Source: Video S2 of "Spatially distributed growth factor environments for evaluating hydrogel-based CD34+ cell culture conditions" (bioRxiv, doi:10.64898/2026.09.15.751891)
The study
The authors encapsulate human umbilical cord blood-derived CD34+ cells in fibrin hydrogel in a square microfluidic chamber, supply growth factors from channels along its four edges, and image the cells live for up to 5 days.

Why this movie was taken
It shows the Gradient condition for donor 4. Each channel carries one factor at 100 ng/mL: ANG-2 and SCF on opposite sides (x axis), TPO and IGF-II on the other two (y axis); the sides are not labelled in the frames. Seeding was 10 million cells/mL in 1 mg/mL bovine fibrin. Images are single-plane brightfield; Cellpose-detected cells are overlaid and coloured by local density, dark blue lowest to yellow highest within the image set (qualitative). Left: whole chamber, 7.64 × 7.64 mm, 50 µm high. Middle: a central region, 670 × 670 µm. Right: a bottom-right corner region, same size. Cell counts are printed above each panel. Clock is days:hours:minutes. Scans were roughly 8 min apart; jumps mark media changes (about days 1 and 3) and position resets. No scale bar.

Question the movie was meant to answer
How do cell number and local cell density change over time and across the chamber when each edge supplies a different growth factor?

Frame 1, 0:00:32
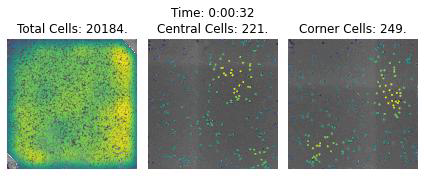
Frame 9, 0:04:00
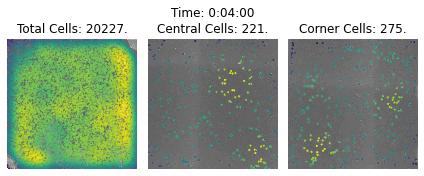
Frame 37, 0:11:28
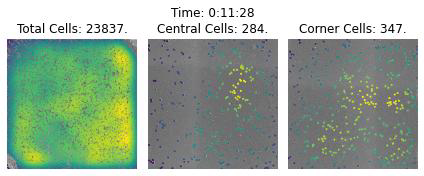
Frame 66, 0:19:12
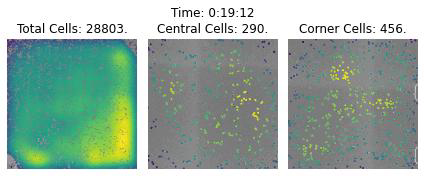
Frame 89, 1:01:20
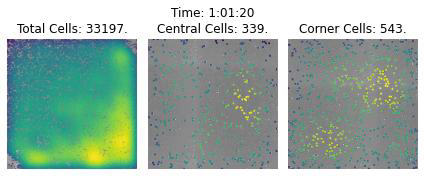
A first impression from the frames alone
CD34+ enrichment becomes L-shaped, as expected if two supportive factors enter from adjoining edges. Early enrichment lies mainly along one side. By day 2, and strongly on days 3-4, detected cells favour two adjoining edges, while the territory near the other two edges becomes the sparsest. The companion StemSpan chamber described in the notes instead ends with crowding around most of its rim. Each chamber corner lies between one x-axis factor and one y-axis factor. From established work, SCF through KIT and TPO through MPL jointly support CD34+ survival and division, so one guess is that SCF and TPO feed the two enriched edges and ANG-2 and IGF-II the other two. The movie does not label the sides. Uneven seeding, flow or tilted focus could give the same pattern.

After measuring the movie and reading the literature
Blood progenitors crowd two adjoining chamber edges
In one chamber from one donor, blood progenitor cells became two to three times denser along the two adjoining edges that the authors label SCF and TPO, but only 1 of 4 donors shows this L shape and 2 of 6 chambers with the same medium on every side end leaning the same way.

The test that would prove the idea, rotating or omitting the factors, was not done, and the replication available goes against it: by eye only 1 of 4 Gradient donors shows the L. What follows concerns one chamber from donor 4.

There the crowding is real in the detections. The chamber starts nearly even. By about 19 hours the bottom and right edges lead, and at the end the bottom band is about 3.4 times as dense as the top and the right about 2.5 times as dense as the left. Both ratios exceed 1.5 in 309 of 376 frames and in 0 of 353 StemSpan frames. The skew also reaches about 2 in bands farther from the border.

The reader's guess matches the authors' labels: SCF at the bottom and TPO on the right in Figures 1, 2C and S4. Figure 4 swaps those edges, but the dense corner still lies between the two. The paper plots the pattern, calls it a potential bias, and maps new and moving cells there. It is not a new observation.

The cause is less secure. Donor-4 StemSpan, with the same medium everywhere, starts with the same slight bias and peaks at 1.45 bottom/top and 1.77 right/left. One repositioning then cuts right/left from 1.70 to 1.16, so placement or cropping can create much of an edge bias. In the Gradient movie the day-1 repositioning lowers bottom/top from 1.91 to 1.58, while the day-3 one leaves both ratios unchanged despite losing 19% of detections. By eye 2 of 6 uniform-medium chambers end favouring both of these sides. Hand counts show a right-edge excess over centre in Gradient (1.54 to 2.46), but StemSpan matches it (1.40 to 2.64). Day-5 stains show no obvious nuclear excess at SCF or TPO. The authors' simulation has TPO above its half-effective dose everywhere by day 1 and SCF below it everywhere by day 2, though media were renewed twice.

For a factor effect stand the size, persistence and interior reach of the skew, mostly after day 3, when detected cells rise by about a third at bottom and right and the top stays flat. Brightness drifts then too.

My judgement: about 55% that SCF or TPO strengthens a pre-existing bias in this chamber, about 35% that bias alone suffices. SCF and TPO are standard expansion factors for cord-blood cells, so even the favoured account is expected biology. Division, survival and movement are not separated.

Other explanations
(a) Chip, loading or placement bias alone: about 35%. For: the two donor-4 chambers start with the same bias (1.09/1.18 and 1.08/1.19); StemSpan reaches 1.45 bottom/top and 1.77 right/left without gradients and loses most of the latter at a repositioning; by eye 2 of 6 uniform-medium chambers (donors 2 and 3 StemSpan) end favouring both these sides, and donor-1 Stem Line II favours the right. Against: larger, persistent, interior skew in donor-4 Gradient.
(b) Tilted focus or uneven detection alone: about 10%. For: one-step 19% loss; day-1 step in the ratio; brightness drift after f242; lowest Cellpose accuracy, 76.7%, in the Gradient centre (92 against 120 by hand). Against: gradual divergence; hand and automatic counts otherwise agree; overall accuracy 93.86%.
(c) Frame-wise colour scaling: about 1%; count-scaled changes persist.
(d) General medium access at edges: explains a rim (late StemSpan), not two edges; under 10%.
(e) Movement toward the factors as main cause: about 10%; untested, because the authors call their tracking inadequate at about 8 min scans.
Components can overlap; these do not sum to 1.

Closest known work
Nearest: the source preprint 10.64898/2026.09.15.751891 (opened as PDF), which reports the same movie, pattern and attribution. What is left: the edge ratios over time, the measured starting bias shared with StemSpan, the effect of repositioning, and the label swap; these are checks, not new biology.
PMC7729524 (opened at passages): cord-blood CD34+-enriched cells, SCF, Flt-3L and TPO doses optimised by designed experiments. Same: SCF and TPO as standard expansion factors. Differs: well mixed, no gradients or fibrin.
PMC4076633 (opened at passages): cord-blood mononuclear cells, IGF2, IGFBPs and ANGPTL3 added to SCF+TPO+FL. Differs: no gradients; ANGPTL3 is not ANG-2.
PMC5807520 (not opened, search abstract only): orthogonal peptide gradients in hydrogels with mesenchymal cells.

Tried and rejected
Colour scaling as cause: rejected. Day-3 reset as cause of the L: rejected for the Gradient movie (ratios unchanged), but my first wording was too broad, since the day-1 reset and the StemSpan reset do change ratios. Corner/centre or edge/centre counts as a test of gradient effect: rejected, StemSpan rises similarly (1.36 to 2.08 printed; 1.40 to 2.64 by hand). Day-3 drop as death: rejected as unproven, being one step across a media change and reset; the hand-counted centre also falls (120 to 89), the edge hardly (215 to 211). Absolute ROI densities: not used. Total counts were read by template matching with no errors on the 49 frames used to build it, not an independent test. Digitising Fig 4 for all donors was not possible with the figures outside the sandbox; those readings are by eye.

